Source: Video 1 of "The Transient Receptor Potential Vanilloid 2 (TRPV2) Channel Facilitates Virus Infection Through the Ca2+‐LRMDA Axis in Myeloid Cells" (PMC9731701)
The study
The authors compare mouse myeloid cells with and without TRPV2, a calcium-permeable cation channel, and test whether the channel plays any part in virus attachment, entry and infection.

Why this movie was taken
It is one of a pair of live recordings comparing the two genotypes. The cells are bone marrow-derived dendritic cells (BMDCs) grown from mice. The file has no genotype label; from the order in the text this is most likely the Trpv2fl/fl control, which still has TRPV2, but this is not certain. Green is CellMask Green, a plasma membrane stain. Red is SV40 virus particles carrying near-infrared quantum dots. The virus was added immediately after membrane labelling, and cells were kept at 37 °C and imaged by high-sensitivity structured illumination microscopy. In the matching figure, arrows mark SV40 particles. Single panel; the printed clock runs from 0 to 15 min over 16 frames (about 1 min apart, inferred). The scale bar is probably 5 µm, as in the matching figure.

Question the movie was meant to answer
Where are the virus particles relative to the cell membrane, and does their position change over time?

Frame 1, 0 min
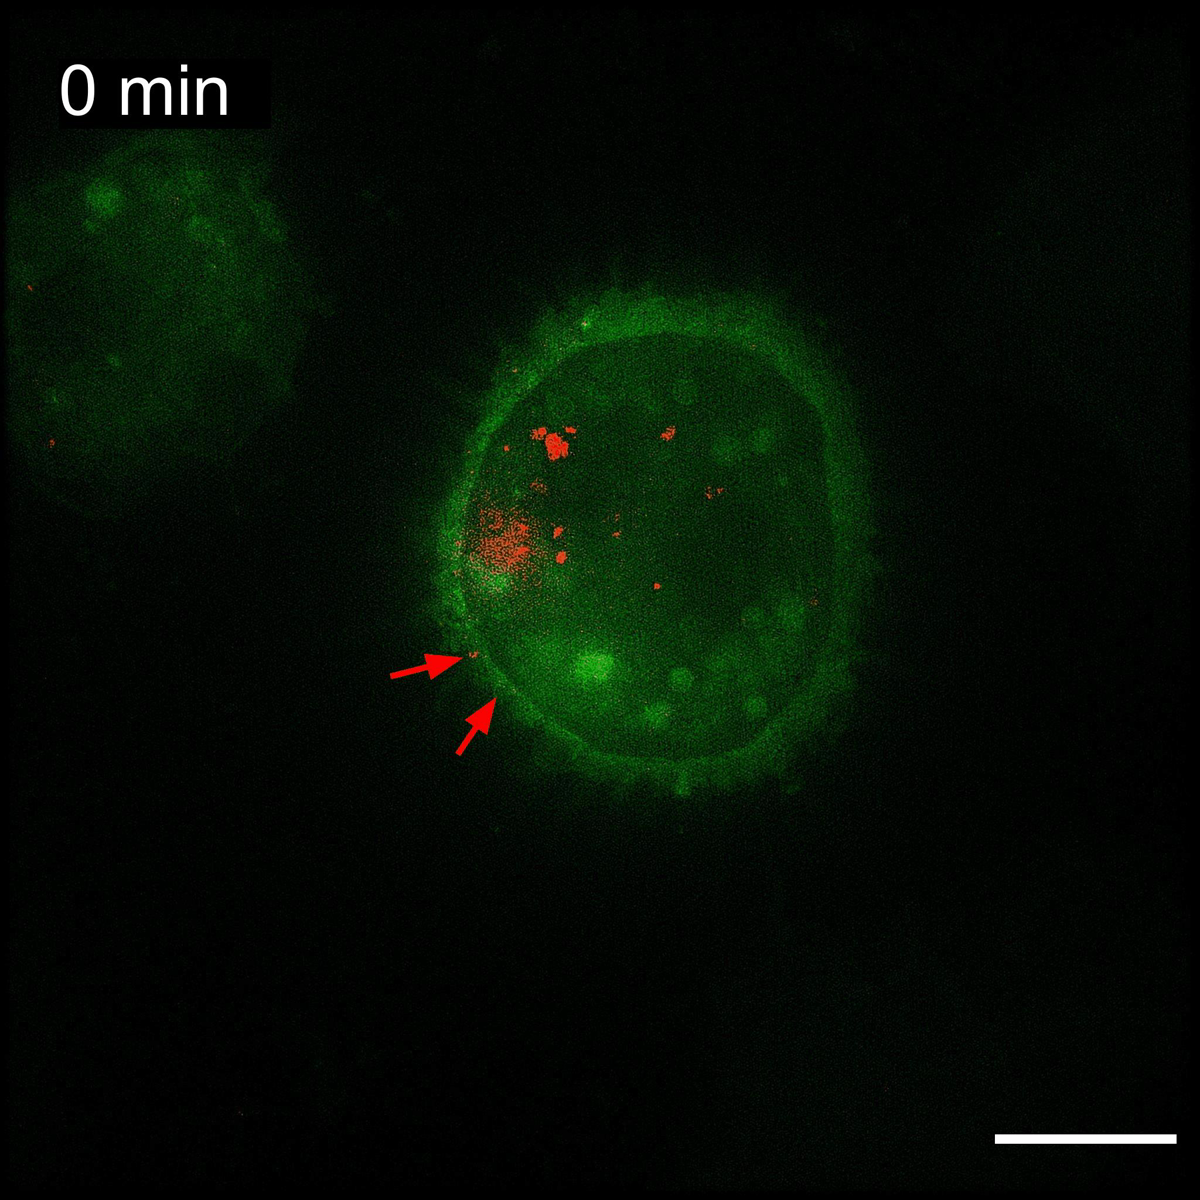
This bone marrow-derived dendritic cell samples its surroundings through a ruffled, spiky surface, and CellMask outlines that surface as a fringe of fine protrusions around a sharp inner contour. In other cells, SV40, a non-enveloped virus of about 45 nm, binds the ganglioside GM1, is drawn in by membrane invagination and travels through endosomes to the ER, then reaches the nucleus. TRPV2 passes calcium and other cations, and could plausibly alter membrane mechanics or the actin cortex and so affect binding or uptake. The movie asks whether particles held at the membrane get across it.

At the start, the cell already carries virus in two places. The arrows mark the border, where one small particle lies against the membrane and the second site has almost no virus signal yet. Larger clusters and a diffuse patch fall within the outline on the same side. They are probably virus gathered in endosomes soon after addition, but a single optical section cannot exclude particles on the membrane above or below, and the diffuse patch is probably out of focus. Rounded CellMask-positive bodies inside suggest that the cell has been internalising its labelled membrane, so its endocytic machinery is probably active. The neighbouring cell carries only a few particles.

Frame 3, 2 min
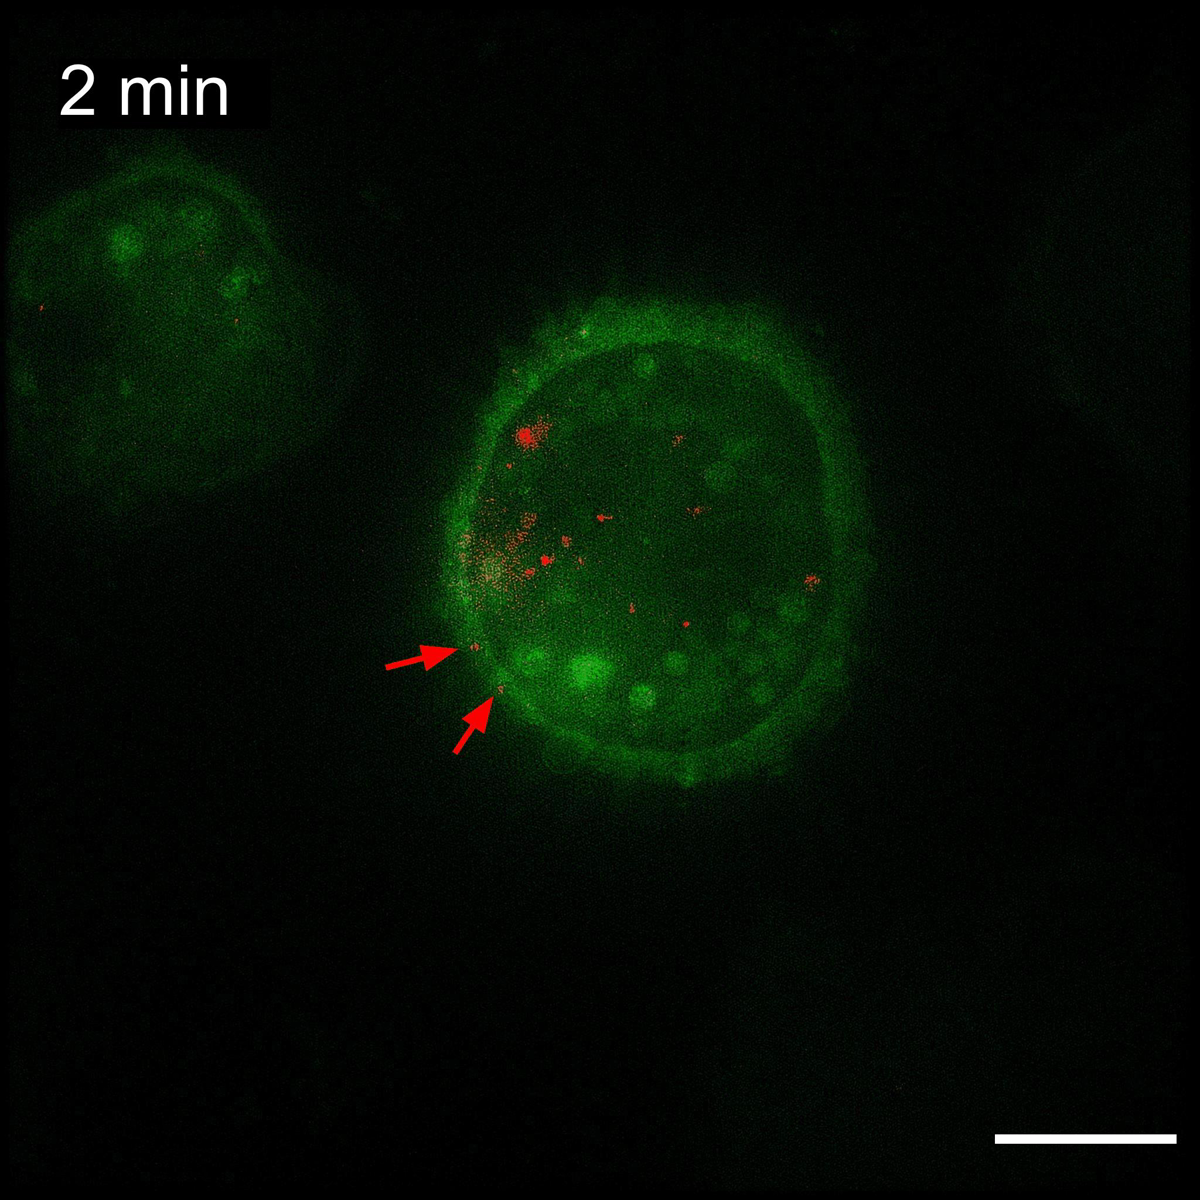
The dendritic cell is still holding virus at its border while virus farther in shifts position. At the upper marked site the particle stays against the outer face of the membrane contour for the whole interval. At the second, a faint signal becomes a distinct particle by 2 min, so SV40 has either newly arrived or moved into focus. Neither has clearly crossed, which fits attachment, though bound particles may simply not have been taken up yet.

Inside the outline, the largest cluster becomes more compact by 1 min and shifts under 1 µm toward the nearby membrane. Such slow, outward movement gives no sign of inward delivery; it could be endosome jostling, or drift on a membrane above or below. The diffuse patch thins, and a cluster strengthens beside the opposite border, close to a CellMask-positive body. Other CellMask-positive bodies also become clearer, probably as vesicles move through the optical section, so fading patches need not mean virus loss.

Between 1 and 2 min the neighbour pushes a thin lamella roughly 1 µm outward, probably by actin-driven spreading. Its contour sharpens too, so focus change may contribute.

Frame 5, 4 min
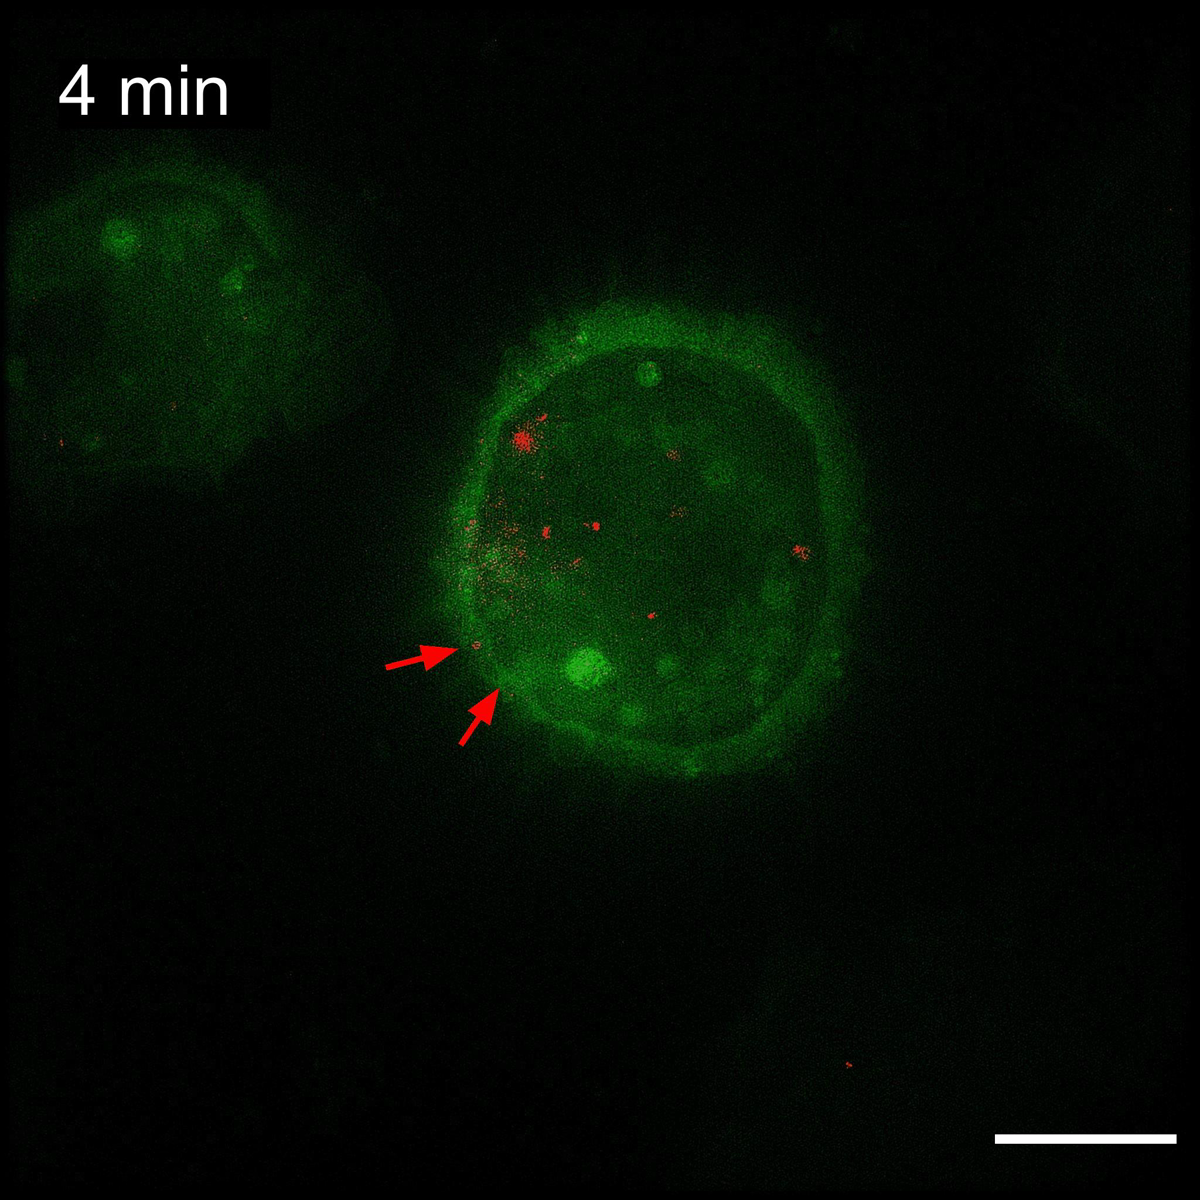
The dendritic cell keeps one virus particle at its border, while its hold on the second is no longer evident. The upper marked SV40 stays on the outer face of the membrane contour throughout, now four minutes without inward movement relative to it, which favours stable attachment over rapid uptake there. At the lower site the signal weakens by 3 min and is nearly gone by 4 min, with no track leading inward. The particle may have detached, been internalised or left the section, and quantum-dot blinking is possible, so its earlier appearance is weak evidence of a new arrival.

Beside the opposite border, a cluster moves about 0.8 µm, mostly parallel to the membrane, nearly all of it by 3 min. It draws away from the CellMask-positive body next to it, so the two are not rigidly joined. This could be virus in an endosome or on a drifting membrane patch. The largest cluster barely moves. A CellMask-positive body under the far membrane brightens and sharpens, and the stain fills it without a paler centre. A membrane-packed endosome would look like this, though stained membrane above and below could fill in a simple vacuole too. The neighbouring cell's lamella reaches roughly 1 µm farther outward by 3 min and then holds.

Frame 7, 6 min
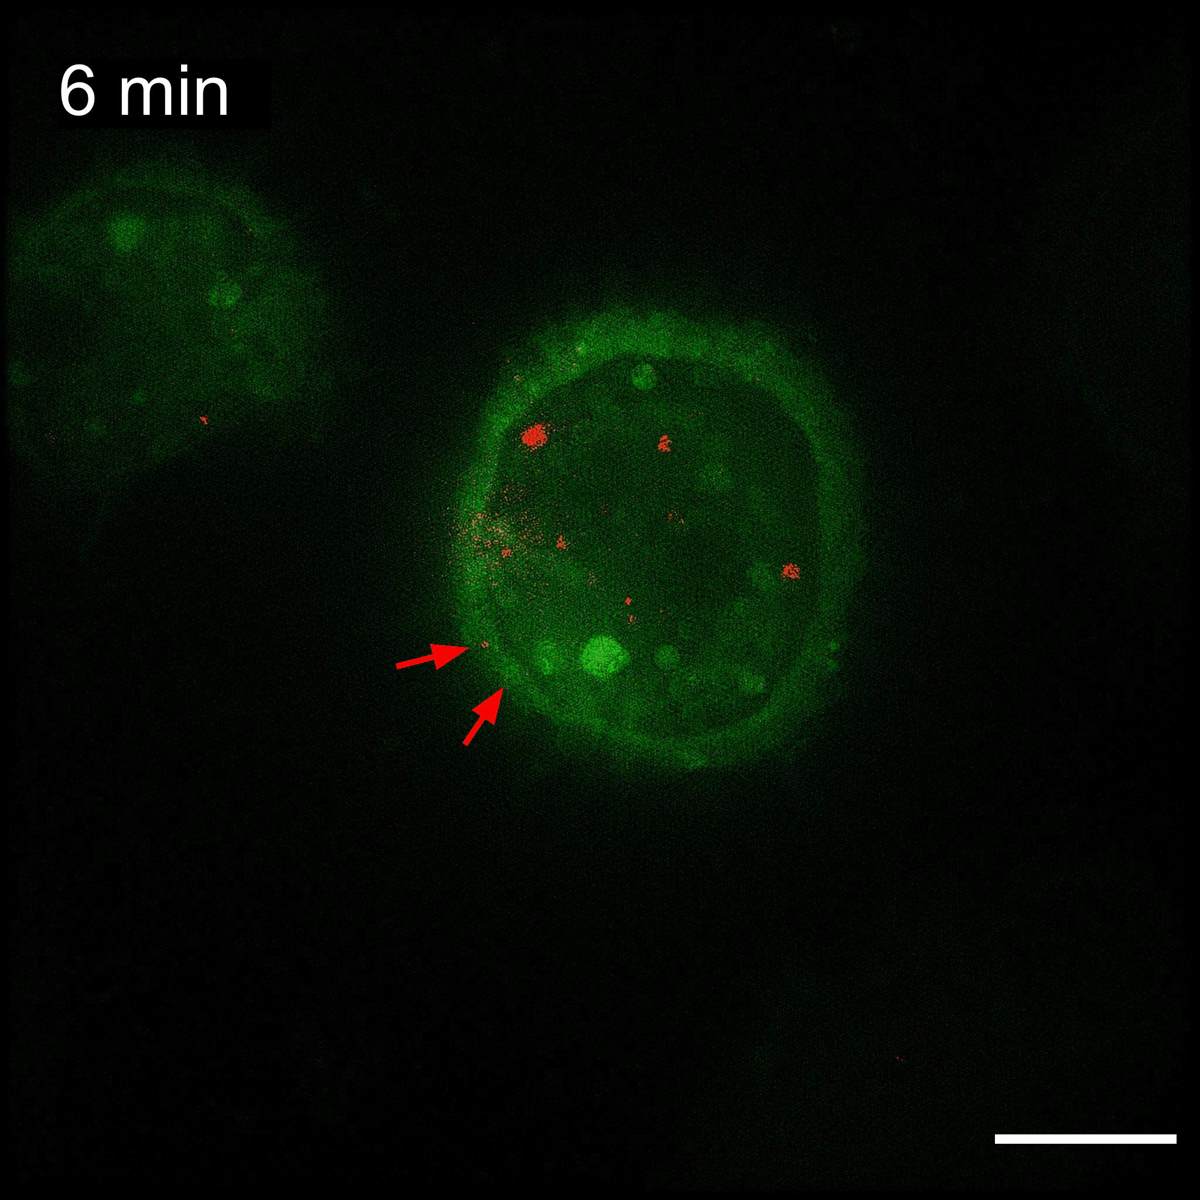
The dendritic cell keeps its marked virus attached while its border shifts inward. The upper SV40 particle and the membrane beside it both move by roughly 0.2 µm toward the cell interior, and the particle stays on the outer face of the contour. It therefore keeps its place at the membrane, as expected if the shifting cortex carries it rather than endocytosis taking it in. The bright CellMask-positive body beneath moves farther, about 0.5 µm, so the cytoplasm is not simply locked to the cortex. The lower site remains without a clear particle, so its fate is unresolved.

Deeper in, the cluster beside the opposite border reverses and travels about 0.6 µm back along the membrane, while the CellMask-positive body next to it keeps moving the other way, closing their gap to about 0.8 µm. Opposite movements so close together rule out whole-cell drift and fit an endosome switching direction, or a patch wandering on the surface. Another cluster becomes brighter and more compact by 5 min, probably because virus gathers in one compartment or comes into focus. The smaller CellMask-positive body beside the brightest one separates more clearly from the marked membrane but carries no evident SV40, so it gives no sign of virus uptake there.

The neighbour's lamella, still faintly extended at 5 min, draws back by 1-2 µm by 6 min. This is probably retraction, though its blurred contour suggests focus contributes.

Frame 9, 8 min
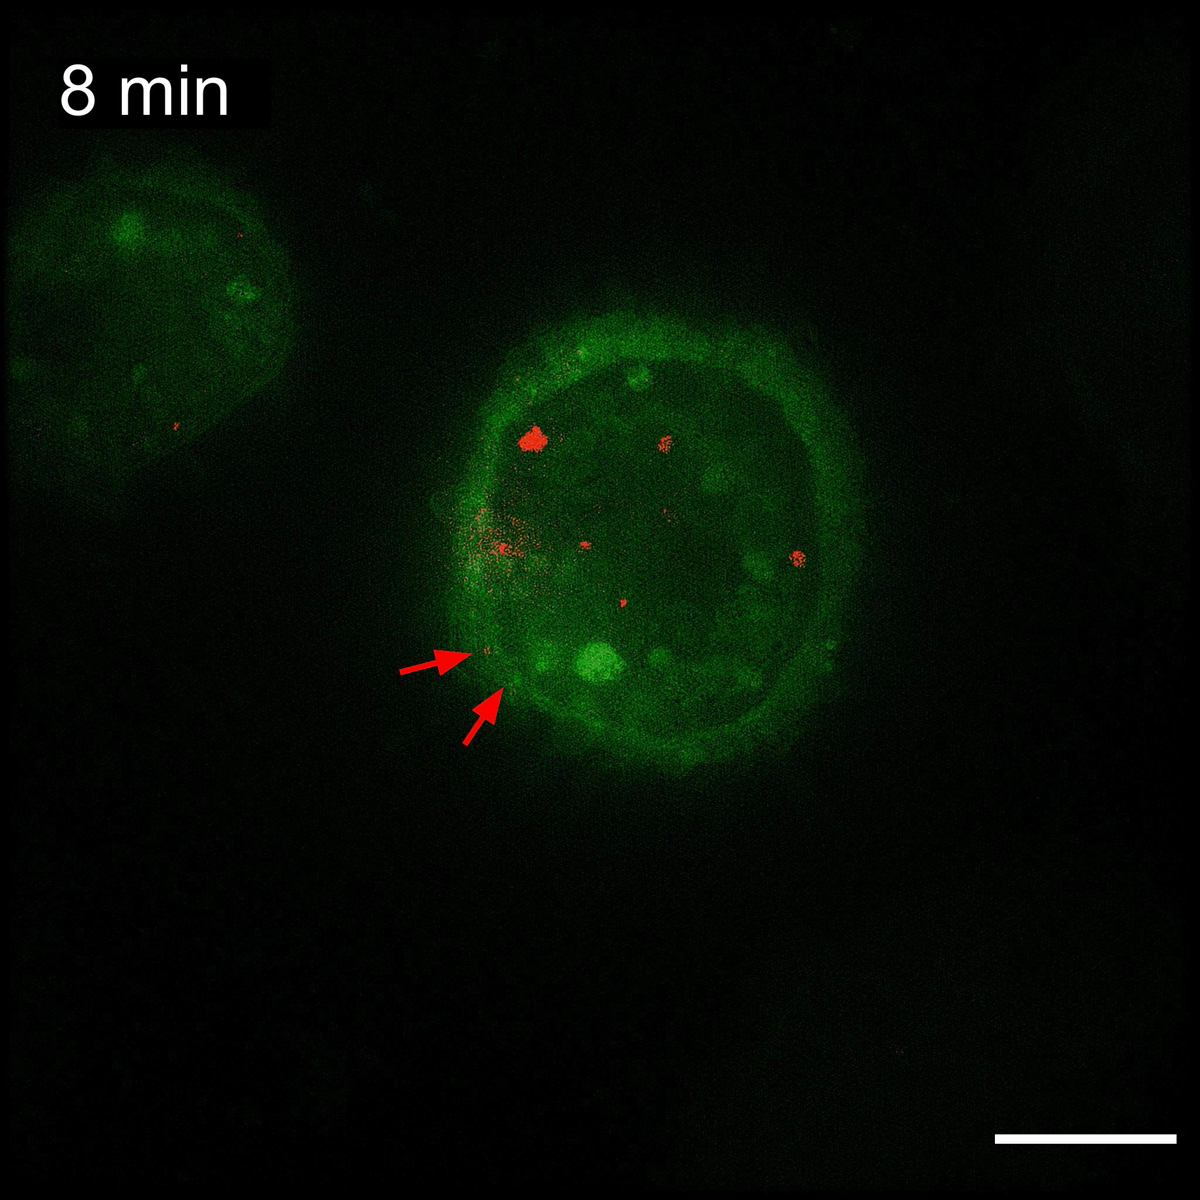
The dendritic cell still holds its upper marked SV40 at the membrane after eight minutes. The particle shifts only about 0.2 µm along the border, which strengthens the case for stable attachment there. At the lower site only a trace of signal appears, too faint to count as rebinding.

Deeper in, a small particle near the diffuse patch holds still until 7 min, then a spot appears about 0.7 µm nearer the cell centre by 8 min. If they are the same particle, this could be an endosome hauled along microtubules, but other spots nearby make its identity uncertain. The cluster by the opposite border turns again and retraces about 0.5 µm along the membrane. It has now shuttled to and fro within roughly 1 µm, which gives no sign of net delivery inward.

From 7 min the cell pushes out a faint rounded membrane loop beside the diffuse patch. It is probably a bleb or ruffle, and carries no evident virus.

The neighbour's ragged edge becomes smooth and nearly 1 µm farther back, mostly after 7 min, while a CellMask-positive body inside moves outward. This suggests further retraction and rounding, though a changed focal level could contribute.

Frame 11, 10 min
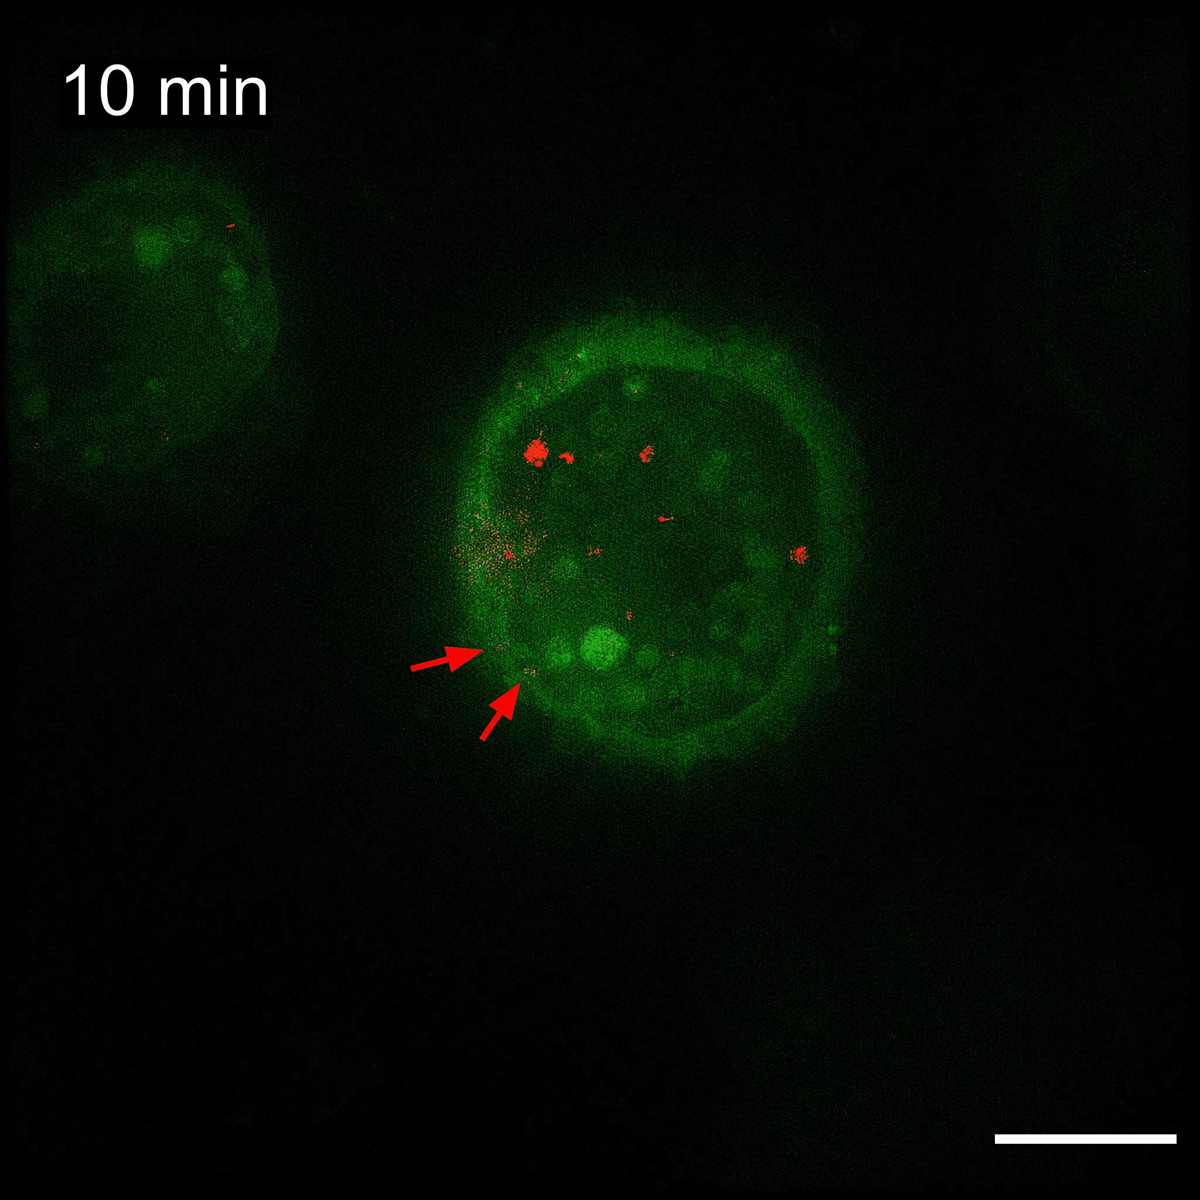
The dendritic cell now shows virus at both marked membrane sites, but the two begin to differ. The upper SV40 particle dims by 9 min and stays in the outer part of the membrane rim as both shift about 0.4 µm inward. The lower signal returns faintly within the rim at 9 min and is distinct by 10 min about 0.45 µm nearer the interior, whereas the cell edge there recedes by only about 0.3 µm. It now lies near the inner side of the rim, having first been seen on the outer face. The nearby CellMask-positive body moves by a similar 0.4 µm, so the particle may be travelling with the cytoplasm, as an internalised virus would. That makes this site a candidate for uptake, but the signal was lost in between, so a new particle, blinking or a changed focal level through a sloping membrane could explain it too.

Deeper in, a small second cluster appears about 0.8 µm from the largest one at 10 min as the latter shrinks. This could be a virus-laden endosome dividing, or another coming into focus. A neighbouring cluster moves roughly 0.5 µm, mostly after 9 min, whereas the one by the opposite border moves little overall.

The membrane loop is gone by 9 min, consistent with a short-lived bleb or ruffle. The neighbour's smooth edge draws in slightly further, and by 10 min a faint new lamella spreads from beside it.

